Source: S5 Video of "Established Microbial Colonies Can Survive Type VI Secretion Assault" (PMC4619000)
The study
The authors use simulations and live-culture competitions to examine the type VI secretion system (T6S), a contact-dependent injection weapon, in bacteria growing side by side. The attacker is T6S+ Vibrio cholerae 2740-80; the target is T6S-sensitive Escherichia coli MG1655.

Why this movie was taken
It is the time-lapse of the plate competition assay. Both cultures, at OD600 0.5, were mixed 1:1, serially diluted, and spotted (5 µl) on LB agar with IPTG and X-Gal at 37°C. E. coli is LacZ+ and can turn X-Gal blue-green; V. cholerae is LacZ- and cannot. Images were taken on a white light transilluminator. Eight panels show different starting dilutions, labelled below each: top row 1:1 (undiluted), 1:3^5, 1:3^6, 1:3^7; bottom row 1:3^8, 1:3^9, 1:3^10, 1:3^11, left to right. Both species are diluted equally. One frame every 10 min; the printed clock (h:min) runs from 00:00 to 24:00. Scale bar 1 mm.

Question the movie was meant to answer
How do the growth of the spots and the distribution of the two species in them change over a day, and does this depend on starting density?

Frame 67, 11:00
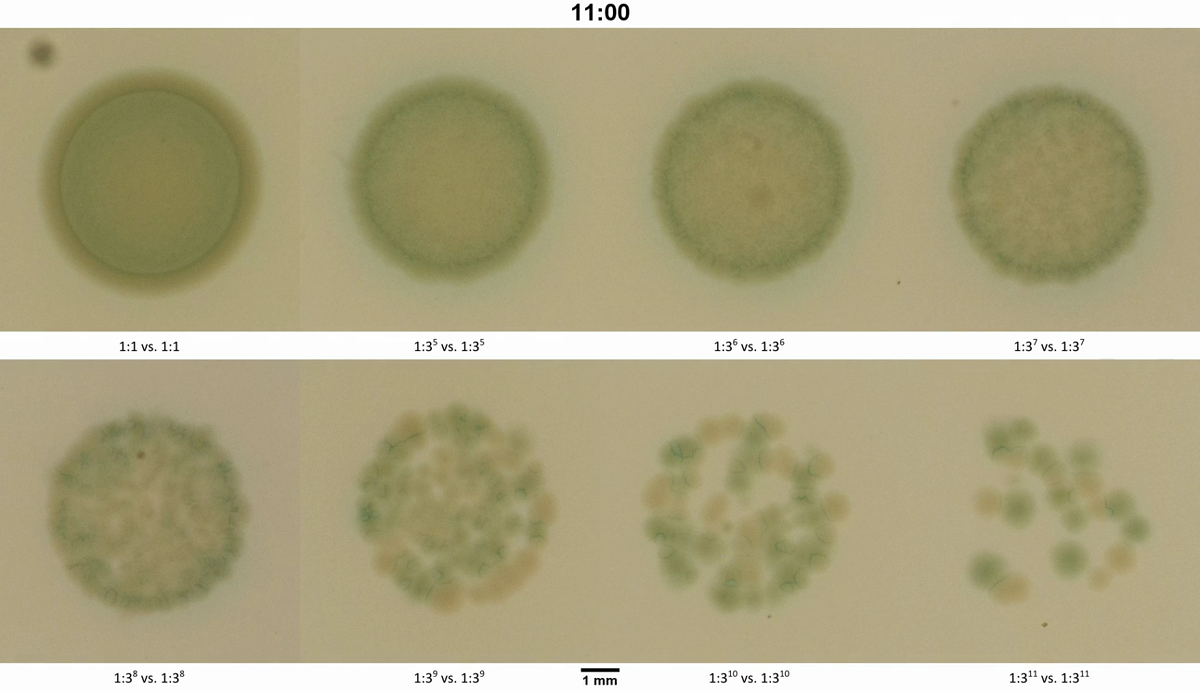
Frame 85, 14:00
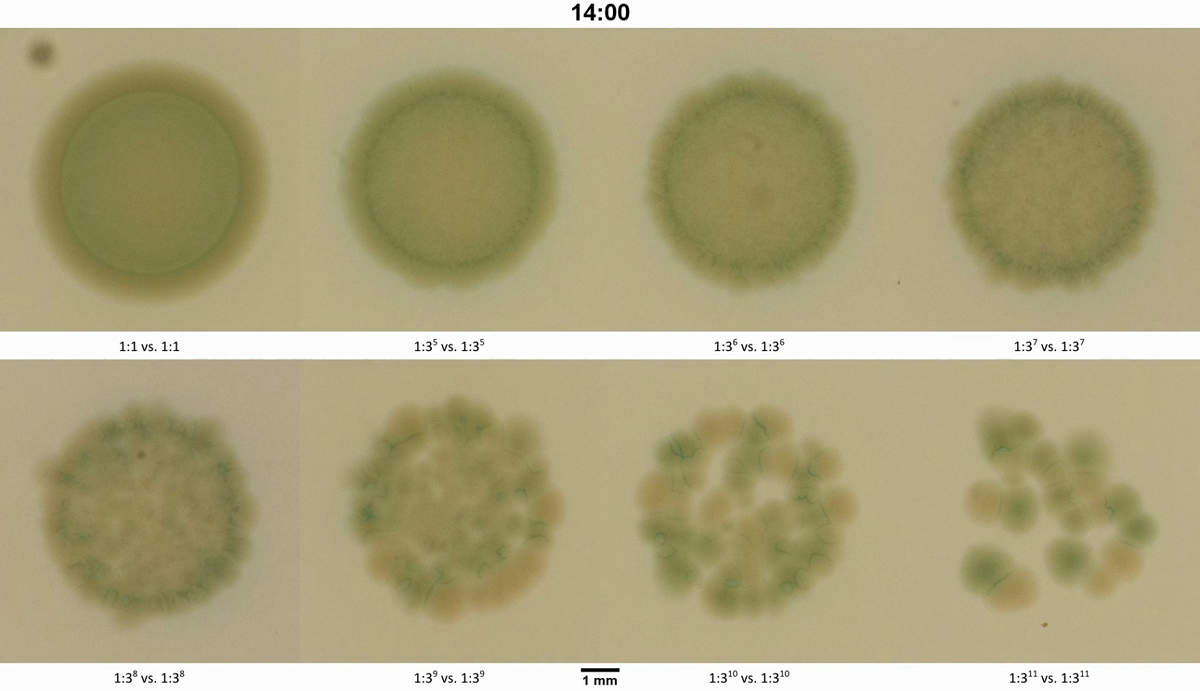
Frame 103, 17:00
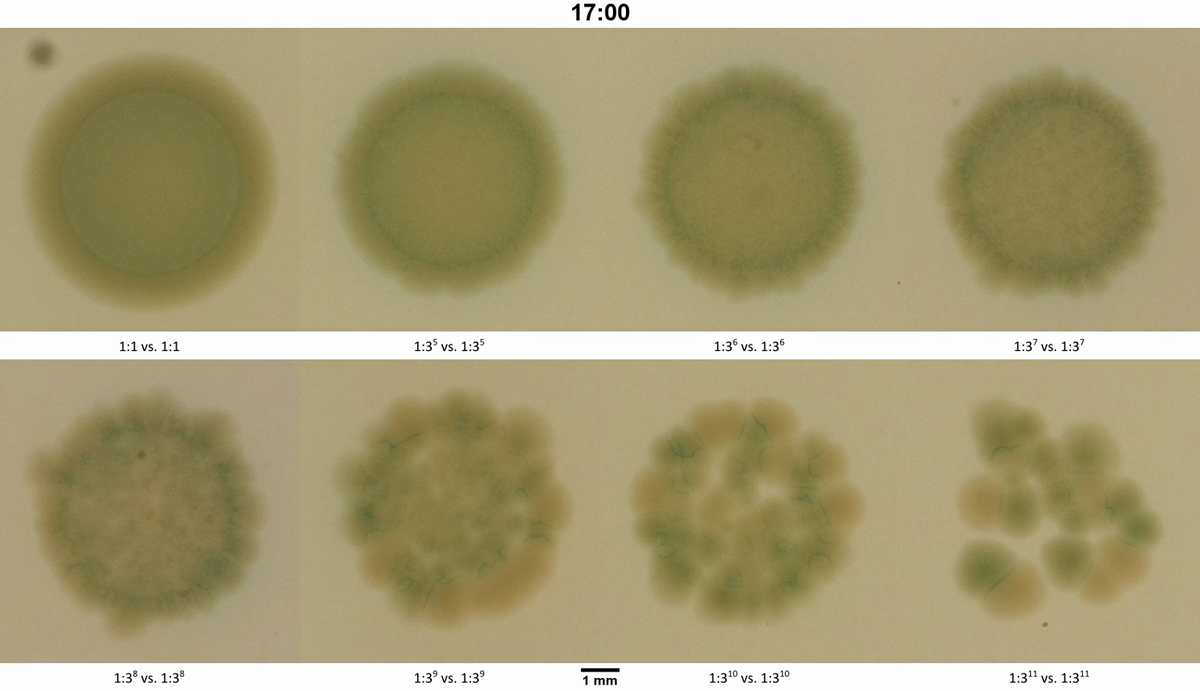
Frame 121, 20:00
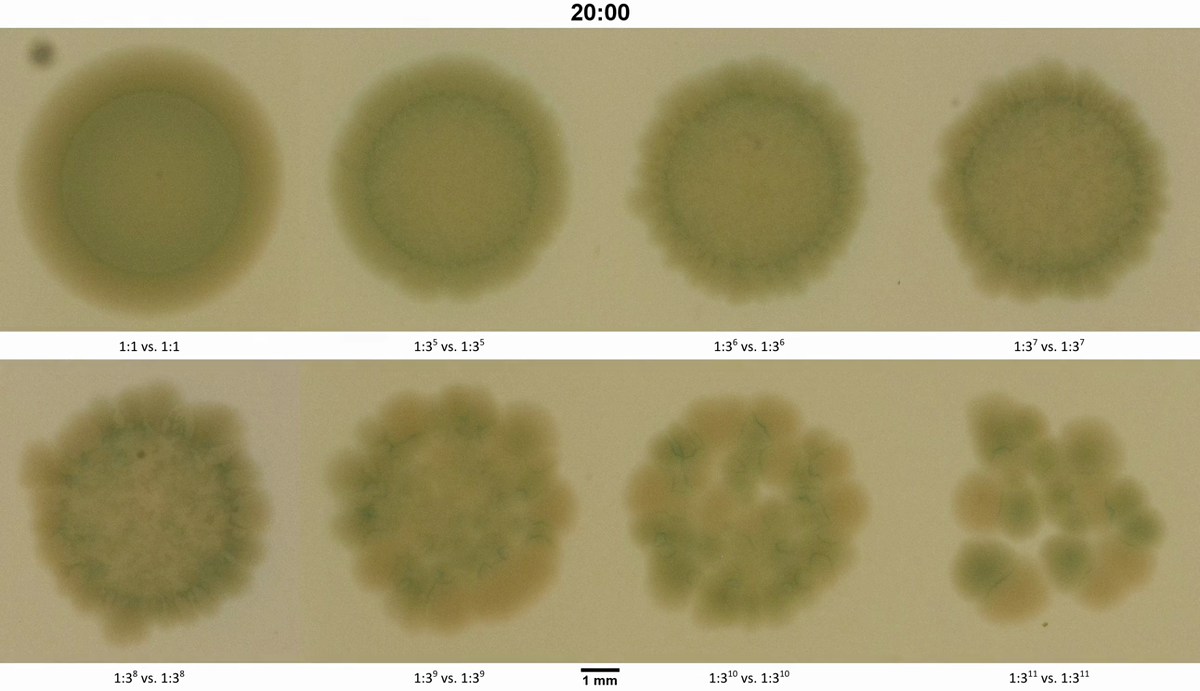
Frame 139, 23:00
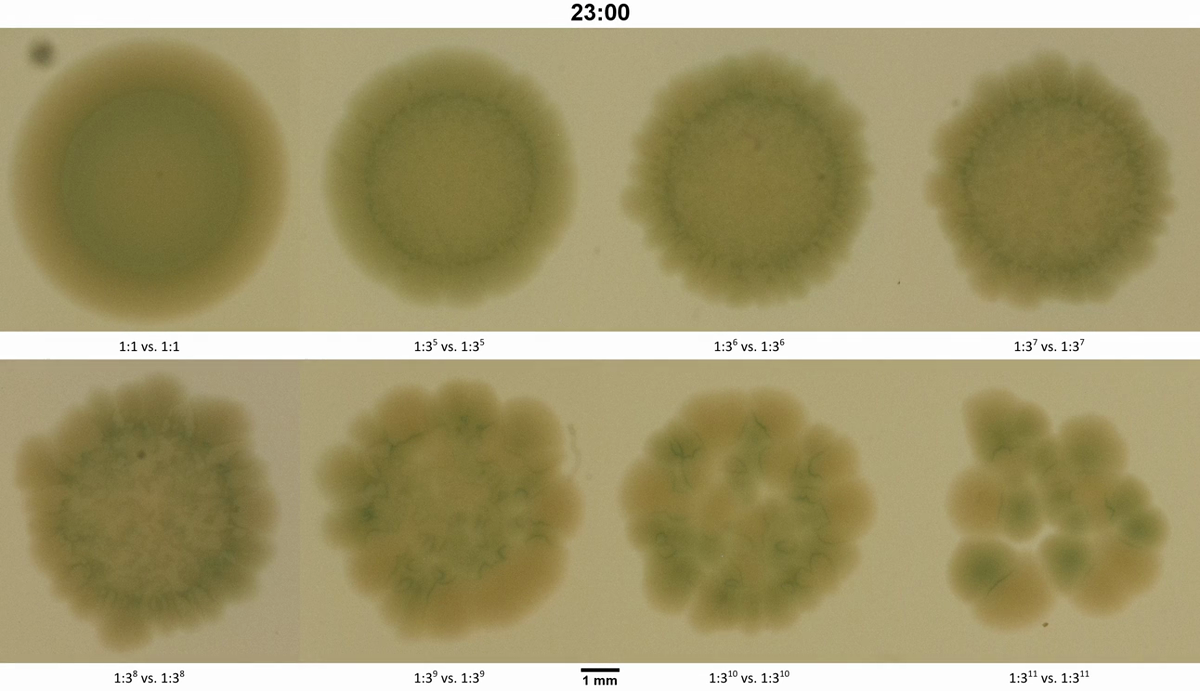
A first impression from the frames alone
Dye concentrates in thin lines where dyed and tan colonies meet, possibly a record of contact killing. Seen: sharp, dark dye lines appear from about 08:20-09:00 as colonies meet. At 1:3^11 several lie on dyed-tan borders, while the seams between touching dyed colonies and between touching tan colonies stay blank. Established: X-Gal product is insoluble, and released beta-galactosidase can stay active. Inference: V. cholerae lyses a thin layer of E. coli, and the spilled enzyme meets X-Gal without a membrane in the way. If so, a standard LacZ plate assay would map killing fronts as well as E. coli cells. Alternatives are an oxygen or pH change at the border, induced lacZ in stressed E. coli, or cells piling up. Few contacts are clear, and one early arc began inside a dyed clump.

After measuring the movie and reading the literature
Dark lines mark borders between rival bacterial colonies
Where some colonies of Vibrio cholerae meet colonies of the E. coli they can kill, a thin dark line forms and lasts for hours, and the paper's authors had already described it and put it down to spilled contents of killed E. coli.

The tests that would show cause are absent. There is no attacker without its type VI weapon, no border between dyed and undyed E. coli, and no stain for dead cells or free enzyme. What follows is therefore an observation, and its mechanism is untested.

The observation holds in the spot where colonies are best separated (1:3^11). Placing seams by hand, I found a thin dark line at 9 of 13 pairs of dyed E. coli and tan V. cholerae colonies, and at 0 of 9 pairs of like colonies. One further dyed-dyed path scored, but it crosses a tan colony's border. The four weak mixed pairs include some that may not touch. The seams were chosen after looking, so I repeated the test with computer-drawn borders. It gave 4 of 11 mixed and 0 of 14 like borders (p = 0.038). At 1:3^10 it found no difference (1 of 11 and 0 of 49), but it merged tan colonies into dyed ones and missed lines that are plain to the eye, so that panel stays uncounted. Lines at 1:3^9 and 1:3^10 are seen by eye only.

In 7 of 9 contacts the line came 10-130 min after the gap closed; in two it read 10-20 min early. The isolated lower-left pair closed at 09:00, showed a line at 09:20 and darkened until 15:50. All nine later lost contrast. Colour is less certain than darkness: three lines are blue-green at 12:20 but only one clearly so at 16:30, in compressed colour. A grey arc also appeared briefly at a free colony edge.

Lysed E. coli collecting at a front that division keeps renewing is the likeliest cause. It explains the need for two species, the narrowness and the persistence, and E. coli is seen lysing beside attackers in the paper's microscopy. Dye already in the killed cells, fresh dye from released enzyme, and debris cannot be separated. Active enzyme release is known for a colicin, not shown here. Piled cells, bent light or a chemical border effect remain possible.

None of this is new in kind. The source paper states that a darkened region lies along interspecies but not same-species interfaces and infers E. coli lysates; its Figure 4c-d hints at the lines. Later work describes dead-cell barriers at such borders. What remains is a set of numbers for one panel and an enzyme idea to test.

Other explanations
1) Pre-formed dye left behind by killed, already coloured E. coli (a version of lysate; about 25% of the 70%). For: dye is insoluble. Against: D10-T7 grows about 6.5 h, but steady arrival of E. coli could do that. Not separable. 
2) Chemical border effect: pH, oxygen, or induced or permeable live E. coli next to V. cholerae. About 13%. For: needs two species; D5-T3 and D1-T1 read slightly before closing. Against: lines are only 0.04-0.13 mm wide and 7 of 9 follow closing. 
3) Cells piling up, or a groove or ridge bending light, with no dye and no killing. About 14%. For: near-neutral colour in most lines at frame 100; the grey non-contact arc on T8 shows that dye-free lines occur. Against: 0 of 9 same-type seams show a line; D7-T4 is blue-green at both times. 
4) Image artefact (compression, sharpening, dust). About 3%. Against: lines stay in place for hours, agar noise 0.006. 
Arcs and loops inside dyed clumps could surround small buried V. cholerae microcolonies; T1 lies below the 1:3^11 arc. Inference, not shown.

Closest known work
Nearest: PMC4619000, the source itself (opened): same lines, same same-species contrast, same lysate inference. Left as new: only seam-by-seam numbers and a time course from one panel, plus an untested enzyme idea. 
PMC7274471 (opened, passages): lysing cells collect at strain borders as 'corpse barriers', A. baylyi vs E. coli, propidium iodide; it cites the source. Same material-at-the-front idea, no X-Gal. 
PMC11896792 (opened, passages): colicin lysis of E. coli releases active beta-galactosidase; supports the enzyme step, not T6S, no colony border. 
PMC5303878 (opened, keyword passages): T6S killing drives patch formation; no dye lines in those passages. 
PMC7858629, PMC11922317 (keyword search only, no match). 
PMC9623500, PMC13642723 (abstract openings only).

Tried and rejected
Automatic colony borders: weak support at 1:3^11 (4 of 11 vs 0 of 14, p = 0.038) and none at 1:3^10 (p = 0.81); segmentation merged tan colonies into dyed ones and missed visible lines, so 1:3^10 is inconclusive, not negative. My first report called three lines blue-green; at frame 100 only one clearly is, so that is withdrawn. Wide-window colour mixed and dominated by the colony colour step. Green-minus-red maps blocky. D3-D5 scored as a line but crosses T2. Onset for D1-T1 and D5-T3 precedes closing by 10-20 min; flanks include colony edges. Grey arc on T8 at no contact. Searches for X-Gal lines or CPRG with T6S found nothing closer than the source.

